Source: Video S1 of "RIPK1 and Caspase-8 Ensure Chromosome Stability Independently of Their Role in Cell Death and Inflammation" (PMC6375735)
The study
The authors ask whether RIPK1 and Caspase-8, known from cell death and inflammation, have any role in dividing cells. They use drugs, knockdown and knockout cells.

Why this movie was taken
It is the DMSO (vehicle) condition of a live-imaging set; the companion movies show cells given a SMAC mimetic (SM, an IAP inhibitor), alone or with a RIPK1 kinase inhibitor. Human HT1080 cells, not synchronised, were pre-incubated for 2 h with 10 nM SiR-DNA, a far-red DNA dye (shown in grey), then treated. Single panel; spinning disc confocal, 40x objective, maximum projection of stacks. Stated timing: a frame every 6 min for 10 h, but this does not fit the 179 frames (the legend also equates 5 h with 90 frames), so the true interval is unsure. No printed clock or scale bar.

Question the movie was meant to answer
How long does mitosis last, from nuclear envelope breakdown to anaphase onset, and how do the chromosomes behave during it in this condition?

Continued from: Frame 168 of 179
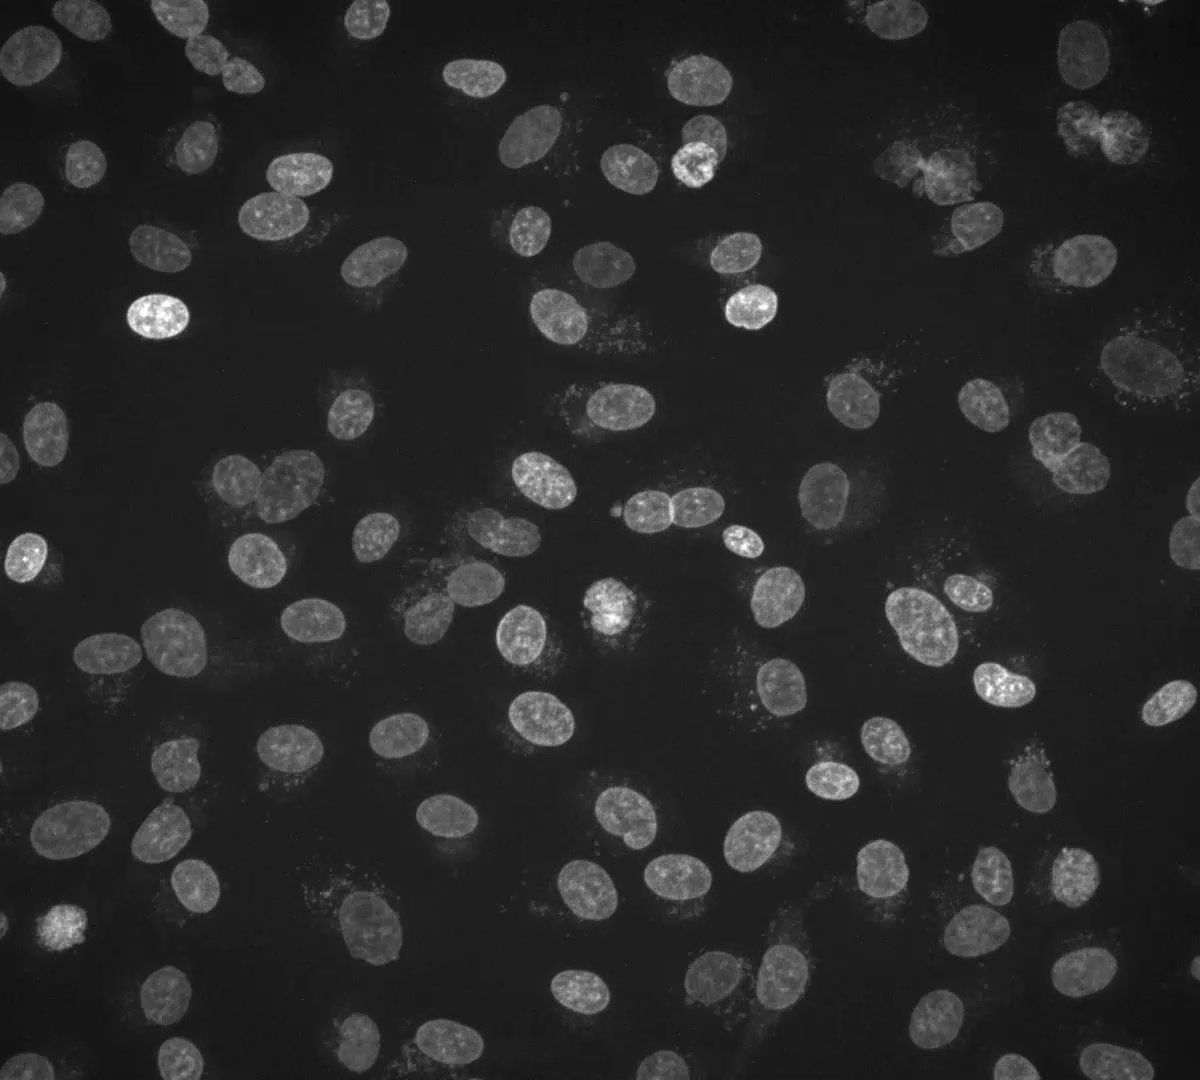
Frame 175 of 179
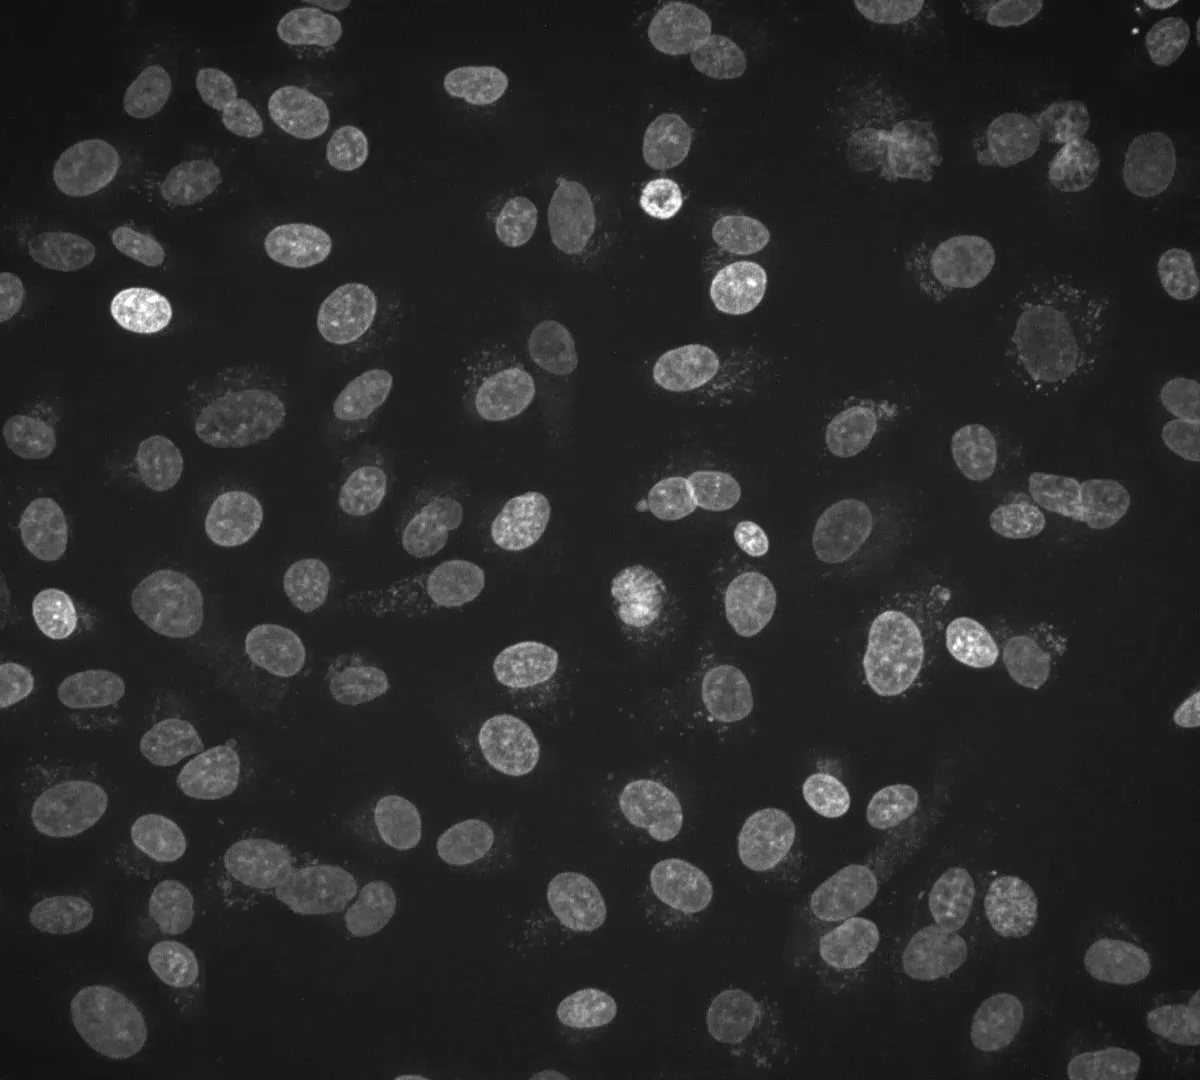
No cell entered mitosis in these seven frames, and the abnormal mitotic exits still divide into cells that recover and cells that do not. The ring-like nucleus overlapped a neighbour, then by 173–175 lay as a small, very bright sphere around a dark centre, about a fifth smaller and much brighter than at 165. After probable slippage its chromatin is compacting again, so this cell may be stalled in decondensation or dying. The central clump stays cleft and coarsely striped. The lower-right cell that exited without visible segregation keeps one grainy, rounded nucleus, which supports tetraploidy.

The unresolved divisions remain joined. Faint cytoplasmic granules, probably dye in vesicles or mitochondrial DNA, form one patch around the petal-lobed mass, hinting that its lobes share a cytoplasm. Near the centre, two nuclei with a small DNA body turn and move together. They met only at frame 145, when the re-expanded sphere came against its neighbour, so they are more likely two closely attached cells than the two nuclei of a failed division.

The ragged lower-left mass left the field by frame 174, so its state stays unknown.

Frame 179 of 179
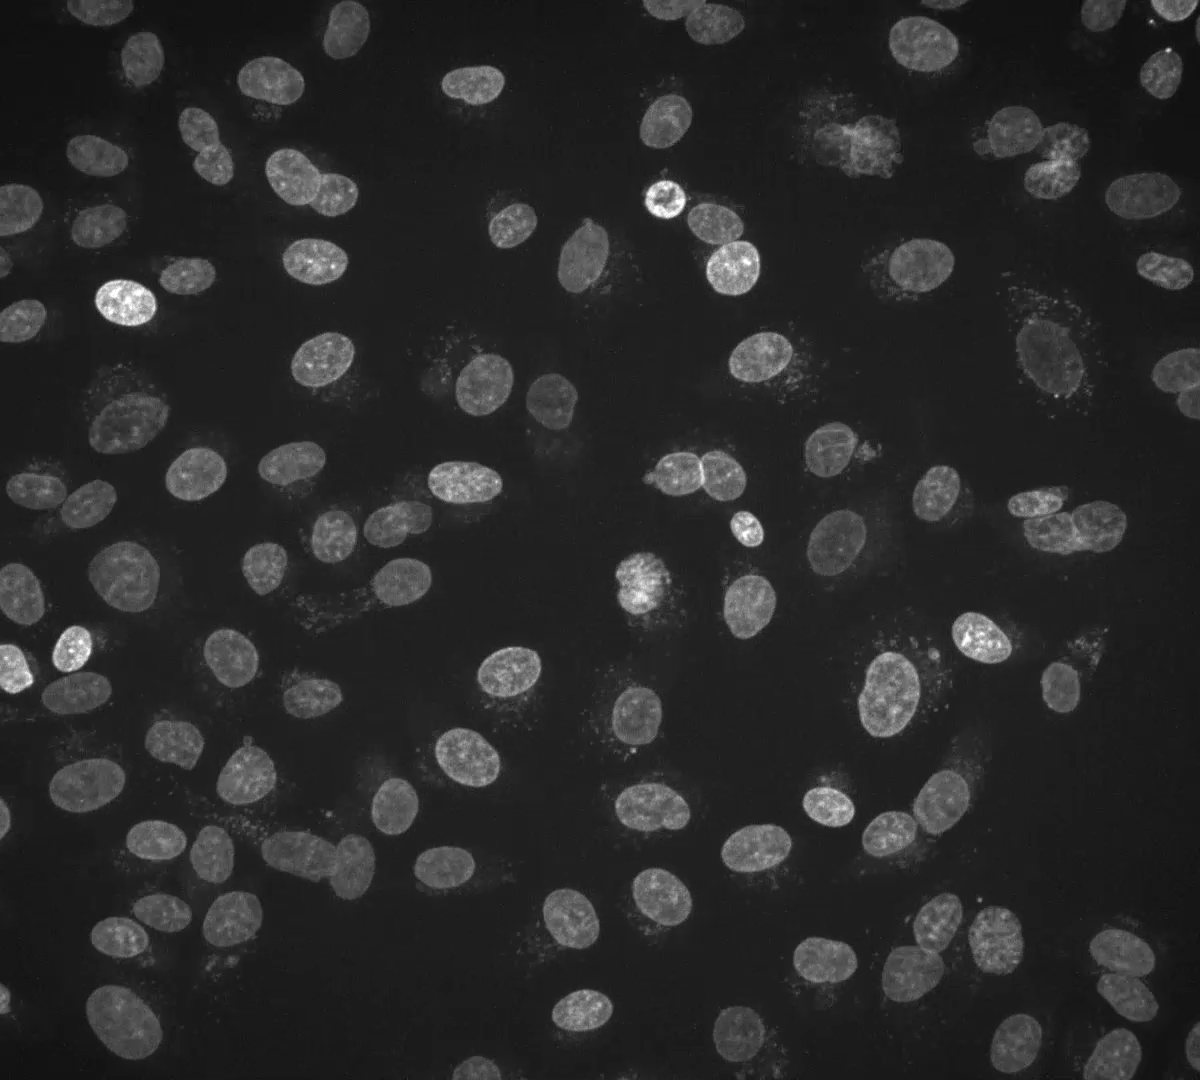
The population ends the movie in migrating interphase: no nucleus entered mitosis over these four frames, and no condensed arrested cell remains. Near the lower right, one nucleus advanced along its cell's faint cytoplasmic extension and slid past a neighbour around frame 178, as expected if the cytoskeleton pulls the nucleus behind a leading process.

The abnormal exits did not recover. The probable slippage nucleus stays a small, bright shell around a dark centre, showing stalled decondensation or slow death without fragmentation. The central nucleus, also after a long arrest, remains cleft and striped. The petal-lobed mass and two bridged pairs are still joined. The touching nuclei near the centre keep moving together, probably as attached neighbours.

Across the movie, the cells timed from breakdown to segregation took about 4–11 frames: four to six early, nine to eleven around frames 40–77. Two more stayed condensed for about 50 frames and exited without segregating, and another exited unsegregated after about ten. Speed and fidelity are separate readouts here, and both vary between cells. SiR-DNA with light can cause bridges (PMC10509460), so these errors cannot be taken as the true baseline; the companion movies carry the same dye and test only the treatment.

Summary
These cycling HT1080 cells condense their chromosomes, break down the envelope, attach chromosomes to the spindle, then separate sisters once the checkpoint is satisfied; SiR-DNA shows only the chromatin. Most cells stayed in migrating interphase. Early divisions (frames 1–32) took 4–6 frames and looked clean. Divisions at 40–77 took 9–11 frames; one of the three was clean, one left a chromatin bridge, and one split its chromatin about three to one by 77, leaving a petal-lobed mass still joined at 179. Two cells then stayed condensed for about 50 frames, from about 80 to 133 and 97 to 145, and loosened into single nuclei without segregating, most likely arrest followed by slippage. No nucleus in view entered mitosis between about 98 and 143. A fresh group divided from 135 to 156, and one lower-right cell exited at about 154 with its DNA in one nucleus. At the end, one slipped nucleus is a small bright shell and the other is cleft. At 6 min per frame the movie spans about 18 h; if 90 frames equal 5 h, about 10 h.

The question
The movie answers this partly. In eight cells that could be timed, envelope breakdown to segregation took about 4, 5, 4, 6, 10, 9, 11 and 6–7 frames: 13–37 min if 90 frames equal 5 h, or 24–66 min at 6 min per frame. Frames 3–8, 11–17, 24–29, 25–32, 39–50, 50–60, 65–77 and 149–156 show this. Chromosomes usually formed a plate that turned briefly end-on and then parted, but some sisters stayed bridged (50–68, 77–179). Three cells left mitosis without visible segregation, two of them after about 50 frames, so an average over segregating cells alone would hide the arrests. Breakdown is inferred from chromatin, timed cells are few, and the interval and treatment are uncertain. Unlike both companion movies, this one starts without bright compact debris, which fits the vehicle condition. No effect of RIPK1 or Caspase-8 can be judged from one field.

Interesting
1. Sister nuclei stayed tethered for about 100 frames, pulling apart and closing again (77–179). They may share one cytoplasm after failed or delayed abscission. The connection is clear; the shared cytoplasm is a guess. A membrane label, photobleaching across the join, and staining for PICH and lamin would test it.

2. Two clumps that could pass for dead cells were probably long mitotic arrests. The right-hand one condensed from a folded nucleus at 96–98, then re-expanded at 145–150 with nearly its original DNA signal; the upper one showed chromosome-like arms, then loosened from 133. My confidence in mitotic exit is fairly high, and in its cause low. The upper nucleus later shrank to a hollow shell, so delayed death is possible. Cyclin B–GFP, a lamin reporter and a caspase sensor would separate these.

3. Slower mitosis, bridges and arrests appeared only after the early, normal divisions, as dye signal rose. In four other human lines SiR-DNA plus 640 nm light tangles sister chromatids and causes anaphase bridges, already in some cells at 20 nM, but without lengthening mitosis (PMC10509460); at 250 nM and above SiR-Hoechst also lowers mitotic entry (PMC5962532). Here the dose was 10 nM, so the dye may explain the bridges better than the delays. Chance is also plausible with so few divisions, so confidence is low to moderate. Varying light and dye doses, using H2B-labelled cells, and staining γH2AX would test it.

